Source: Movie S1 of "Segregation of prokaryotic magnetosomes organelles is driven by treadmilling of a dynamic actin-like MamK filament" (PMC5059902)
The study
The authors work on the magnetotactic bacterium Magnetospirillum gryphiswaldense MSR-1. Its magnetosomes, membrane-enclosed magnetite crystals, are lined up in a chain. They use live fluorescence imaging, photobleaching, photoconversion and electron microscopy to ask how the chain is handled through the cell cycle, and what the actin-like protein MamK does in it.

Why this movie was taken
It is the wild-type description of chain location, filmed in synchronized living cells on an agarose pad; another movie shows a MamK point mutant. Green is EGFP fused to MamC, an abundant magnetosome protein used as a marker of chain position. The cell bodies appear in red and black relief; the paper does not explain this colour, but it is probably a transmitted-light (DIC) image. It is a single field with a left and a right cell, without panels or a printed clock. Frames are 5 min apart, 20 frames, 95 min in all. Scale bar 1 µm.

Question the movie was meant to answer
Where is the magnetosome chain signal in wild-type cells as the cell cycle proceeds, and does its position change over time?

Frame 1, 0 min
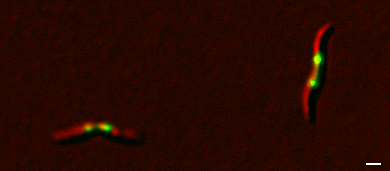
*Magnetospirillum* builds magnetosomes, magnetite crystals inside vesicles of inner-membrane origin, and strings them into a chain that acts as a compass needle, passively aligning the swimming cell with magnetic field lines. In other work, MamJ tethers the vesicles to filaments of the actin-like MamK, which run along the cell, and the chain lies at mid-cell. That placement creates a problem at division: the septum must cut through a magnetically cohesive chain, and each daughter then holds its half near a new pole, away from its own centre. The movie tests whether the chain stays put or is moved as the cycle proceeds, with MamC-EGFP reporting where magnetosomes are but not showing MamK itself.

Both cells now keep their magnetosomes in the central region, leaving the polar arms without detectable MamC. The right cell, roughly 6–7 µm long, has two MamC concentrations about 1.5 µm apart flanking its middle, joined by fainter signal, so they are probably parts of one chain or a chain beginning to separate. The left cell has two closer clusters on either side of a bend at its middle. Neither shows a clear division constriction; the bend could be an early division site or simply spirillum curvature. Single magnetosomes are too closely spaced to resolve.

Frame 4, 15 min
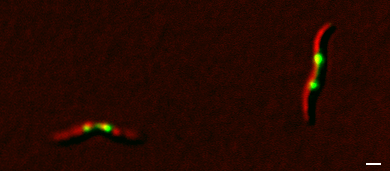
The magnetosome chain stays in the central part of both cells over these 15 minutes, but its two MamC concentrations may be starting to move apart. In the right cell their spacing goes from about 1.6 to 1.8 µm, all of it in the last 5 minutes. In the left cell it goes from about 1.25 to 1.4 µm, also late. Each shift is close to the resolution limit, so one interval does not prove transport. The cells also lengthen slightly, by a few percent at most, so growth between the clusters could contribute. Chain halves moved toward the future daughter centres by dynamic MamK filaments would probably outpace growth, which later frames can test.

Faint MamC signal still bridges the right cell's clusters, so the halves may not be fully separated. The smaller cluster's temporarily broader, dimmer appearance at 10 minutes is probably defocus rather than magnetosomes dispersing. One arm of the right cell, beyond the larger cluster, carries very faint MamC spots at 5, 10 and 15 minutes. They could be a few stray magnetosomes or MamC-bearing vesicles outside the chain; the other arms stay essentially empty. Neither cell shows a definite septum.

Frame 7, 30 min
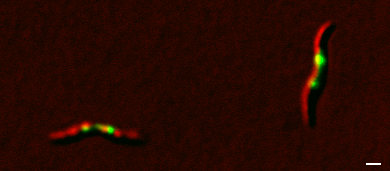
The left cell's magnetosome groups are now separating more convincingly, with MamC spacing rising stepwise from about 1.4 to 1.7 µm. A weak-signal gap near the bend widens between the compact cluster and the longer group opposite, whose faint tail still points toward mid-cell. This fits one chain being split into unequal-looking segments. The cell lengthens only about 5%, so uniform growth cannot explain a roughly 20% gain. However, its added length is also about 0.3 µm, so growth concentrated between the groups could. Transport on treadmilling MamK is the other candidate, but neither filaments nor growth zones are labelled here.

The right cell does not match: its clusters return to about 1.7 µm apart, so the earlier late gain there was probably fluctuation rather than the start of segregation. Its dimmer, blurred lower cluster at 30 minutes may be defocus. Both cells keep their magnetosomes central, without a definite septum.

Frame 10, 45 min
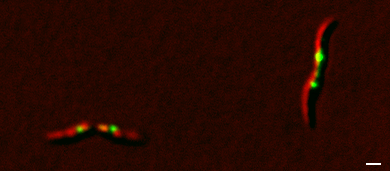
The left cell is now moving its chain halves apart faster than it grows. MamC spacing rises every frame, from about 1.7 to 2.2 µm, with larger later steps, while the cell gains only about 0.2 µm. Each main cluster also sits slightly closer to its own pole, which growth confined between them would not produce. This favours transport, probably on MamK, over the growth explanation left open earlier, although rearrangement within a half may add to the shift: the longer half now resolves into two spots, its inner one lagging near mid-cell. The mid-cell gap is now almost free of MamC. It lies at the bend, a plausible division site, but the bend has been there from the start and is no sharper now, so it gives no sign that constriction has begun.

The right cell's clusters part from about 1.65 to 1.85 µm, a gain that its roughly 5% growth could nearly match. A thin MamC strand still reaches from the larger cluster toward the smaller, so this chain is probably not fully divided. The smaller cluster is compact again, supporting defocus at 30 minutes.

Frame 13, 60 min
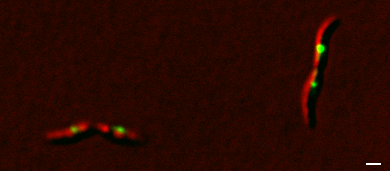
Both cells are now moving chain halves toward the middles of the future daughters. In the left cell MamC spacing rises from about 2.2 to 3.1 µm while the cell barely lengthens. Both halves advance by a similar 0.4 µm toward their poles, strengthening the case for transport over growth. The lagging inner spot stays near mid-cell until 50 minutes, then advances about 0.3 µm by 55 behind the leading cluster. By 60 minutes it is no longer separate and the leading cluster is longer, so those magnetosomes have probably been drawn into the group rather than left behind.

The right cell's chain has probably separated: its MamC bridge thins at 50 minutes and has a gap by 55, at a slight notch that may be early constriction. Each half keeps a remnant of the bridge as a tail, and the smaller half's tail still reaches back to the notch. Spacing then rises from about 1.9 to 2.4 µm because the larger cluster moves some 0.5 µm poleward. The smaller one does not move, so the halves can travel unequally. Loss of a holding link may have released the larger half onto MamK-driven transport, but neither MamK nor the division machinery is labelled.

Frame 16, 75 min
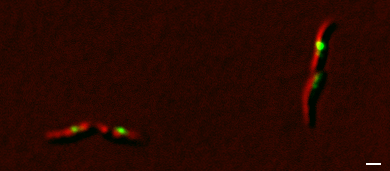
The left cell has nearly stopped moving its chain halves. MamC spacing, which had grown by about 0.9 µm in the preceding 15 minutes, now stays near 3.1 µm apart from a dip to 2.8 at 70 minutes, with each cluster within roughly 0.3 µm of the middle of its prospective daughter. The cell's length has hardly changed since 45 minutes, through both the fast movement and the halt, so the halt reflects transport or anchoring rather than growth ceasing. What sets the stopping point, perhaps MamK organization or a positioning cue, is not visible.

The right cell advances division abruptly. Between 60 and 65 minutes its slight notch becomes a clear indentation, the two halves shift out of line and pole-to-pole length drops by about 0.25 µm, as if a weakened septum let the daughters pivot or twist against each other. In other work this species constricts from one side (PMC6414705), which could provide such a hinge; completed cytokinesis cannot be judged. The larger cluster creeps another 0.2 µm to about the middle of its daughter. The smaller group dims to about half between 65 and 70 minutes while the larger does not, leaving a streak whose tail reaches the division site. Magnetosomes merely spreading along the cell should keep their total signal, so this daughter tilting or rolling out of focus fits better. A faint spot persists at the old position, so the half has not retreated. Fainter spots farther poleward come and go and do not establish transport.

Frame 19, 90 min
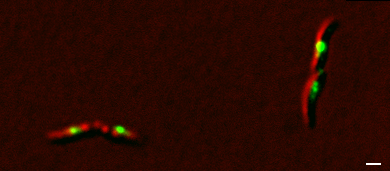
The right cell now holds its lagging chain half clear of the division site, so the two halves segregate one after the other. Between 75 and 80 minutes the MamC next to the septum disappears and the smaller group's centre shifts about 0.4–0.5 µm poleward; it then holds as an elongated row, about 1 µm long by 90 minutes. The advance of the leading magnetosomes is smaller: compared with the faint outer spot at 75 minutes, the peak at 85–90 lies only about 0.2 µm farther on. Part of the apparent jump may therefore be the tail being drawn in, or the cell turning back into focus, rather than the whole half travelling. The group's signal roughly doubles at 90 minutes, so the dimming at 75 was not loss of magnetosomes. The larger cluster stays at the middle of its daughter and the cell barely lengthens, so growth does not explain the clearing; transport, probably on MamK, remains the best candidate. The smaller half still lies well short of its daughter's centre.

Division advances too: by 85 minutes the indentation cuts distinctly deeper and the daughters' outlines look almost separate, though separation cannot be confirmed. A faint MamC spot there at 90 minutes may be a few magnetosomes left behind, though it appears only as signal brightens in both cells, probably through focus.

The left cell's clusters fluctuate, about 3.3–3.4 µm apart at 80 and 85 minutes and 3.1 at 90, without lasting displacement, supporting retention near the future daughter centres.

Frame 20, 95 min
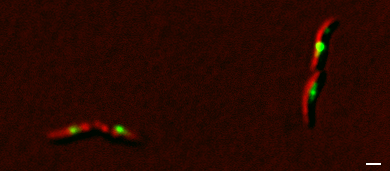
The system ends with both chains divided and each main MamC group on its own side of the division plane. In the right cell, the magnetosomes of the lagging half now concentrate nearer the centre of their daughter: the brightest point moves about 0.25 µm poleward, while the ends of the row move only about half as far. That could be rearrangement within the row, a focus change or another small step of transport; one interval cannot separate them. The half still sits about 0.5 µm short of its daughter's centre, so its relocation is not finished. The larger half stays close to centre.

The faint MamC at the division site is gone, so it gives no evidence of magnetosomes stranded there. A weak spot beyond the larger half, toward the old pole, is clearer now, but similar spots came and went earlier. The daughters look distinct across the deep indentation, although only a membrane marker could show completed cytokinesis.

The left cell's halves remain about 3.1 µm apart without an obvious deep constriction. Chain relocation therefore preceded visible late division there, which argues against septation itself pushing the halves apart. MamK-driven transport remains an inference.

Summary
*Magnetospirillum* keeps its magnetosomes in a central chain, so at division it must split the chain and give each daughter a half. MamC-EGFP showed two linked or neighbouring groups at mid-cell at 0 min, about 1.25 µm apart in the left cell and 1.6 µm in the right. The left cell separated its halves gradually from about 15 min and fastest between 45 and 60 min, reaching about 3.1 µm while the cell barely lengthened; they then held, with fluctuations of about 0.3 µm, near the centres of the prospective daughters. The right cell lengthened by about 13% in its first hour and lost its MamC bridge around 55 min, at a slight notch. Its larger half then moved about 0.5 µm in 10 min and settled near its daughter's centre by 75 min. Division advanced abruptly at 60–65 min, when the halves shifted out of line, and the indentation deepened again at about 85 min. The smaller half stayed put until 65 min, dimmed, and was clear of the division site from 80 min; by 95 min it still lay about 0.5 µm short of centre. Growth alone cannot explain the left cell's separation or the larger half's movement. Transport on treadmilling MamK, reported for this species (PMC10653835), is the likely cause, but MamK was not visible.

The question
The MamC signal starts at mid-cell and its position does change: the chain divides and its halves move toward the centres of the future daughters. The movie answers this clearly for these two cells. Frames at 0 and 30 min show the central location, 45–60 min the left cell's segregation, and 55–95 min the right cell's slower, sequential segregation; 60–95 min show retention of the left cell's halves. It answers only partly for wild-type cells generally, because there are two cells, less than one full cycle and 5 min sampling. It shows neither MamK's role nor, without a membrane marker, completed cytokinesis. In the companion *mamK* D161A movie the main groups stay off-centre, near a pole or division site, for 240 min, which fits a MamK requirement but is one field.

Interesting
1. Chain movement and constriction seem loosely coupled. The left cell finished relocation without obvious deep constriction, while the right cell's second half moved after constriction was clear. Septation may not drive movement. Confidence is moderate; co-image MamC with FtsZ and a membrane dye, and block division.

2. The right cell's halves moved one after the other, the larger first. Each half may be released or pulled independently, perhaps by separate MamK filaments or a residual link at mid-cell. Confidence is fairly high for the order and low for the cause; the smaller half's timing is blurred by its dimming at 70–85 min, probably the daughter tilting out of focus as the septum gave way. Image MamK and MamC together in focus stacks at shorter intervals in many cells, with bleached marks on filaments.

3. Three of the four halves stopped near daughter centres, and both cells ended with spacing near 3.1 µm. The left cell's halves moved and stopped at nearly constant cell length, so growth did not set the halt. A positioning cue could set the endpoint, or a fixed travel distance could. Confidence is moderate for stopping and low for a cue. Compare stopping positions across cell lengths, including elongated, division-blocked cells.

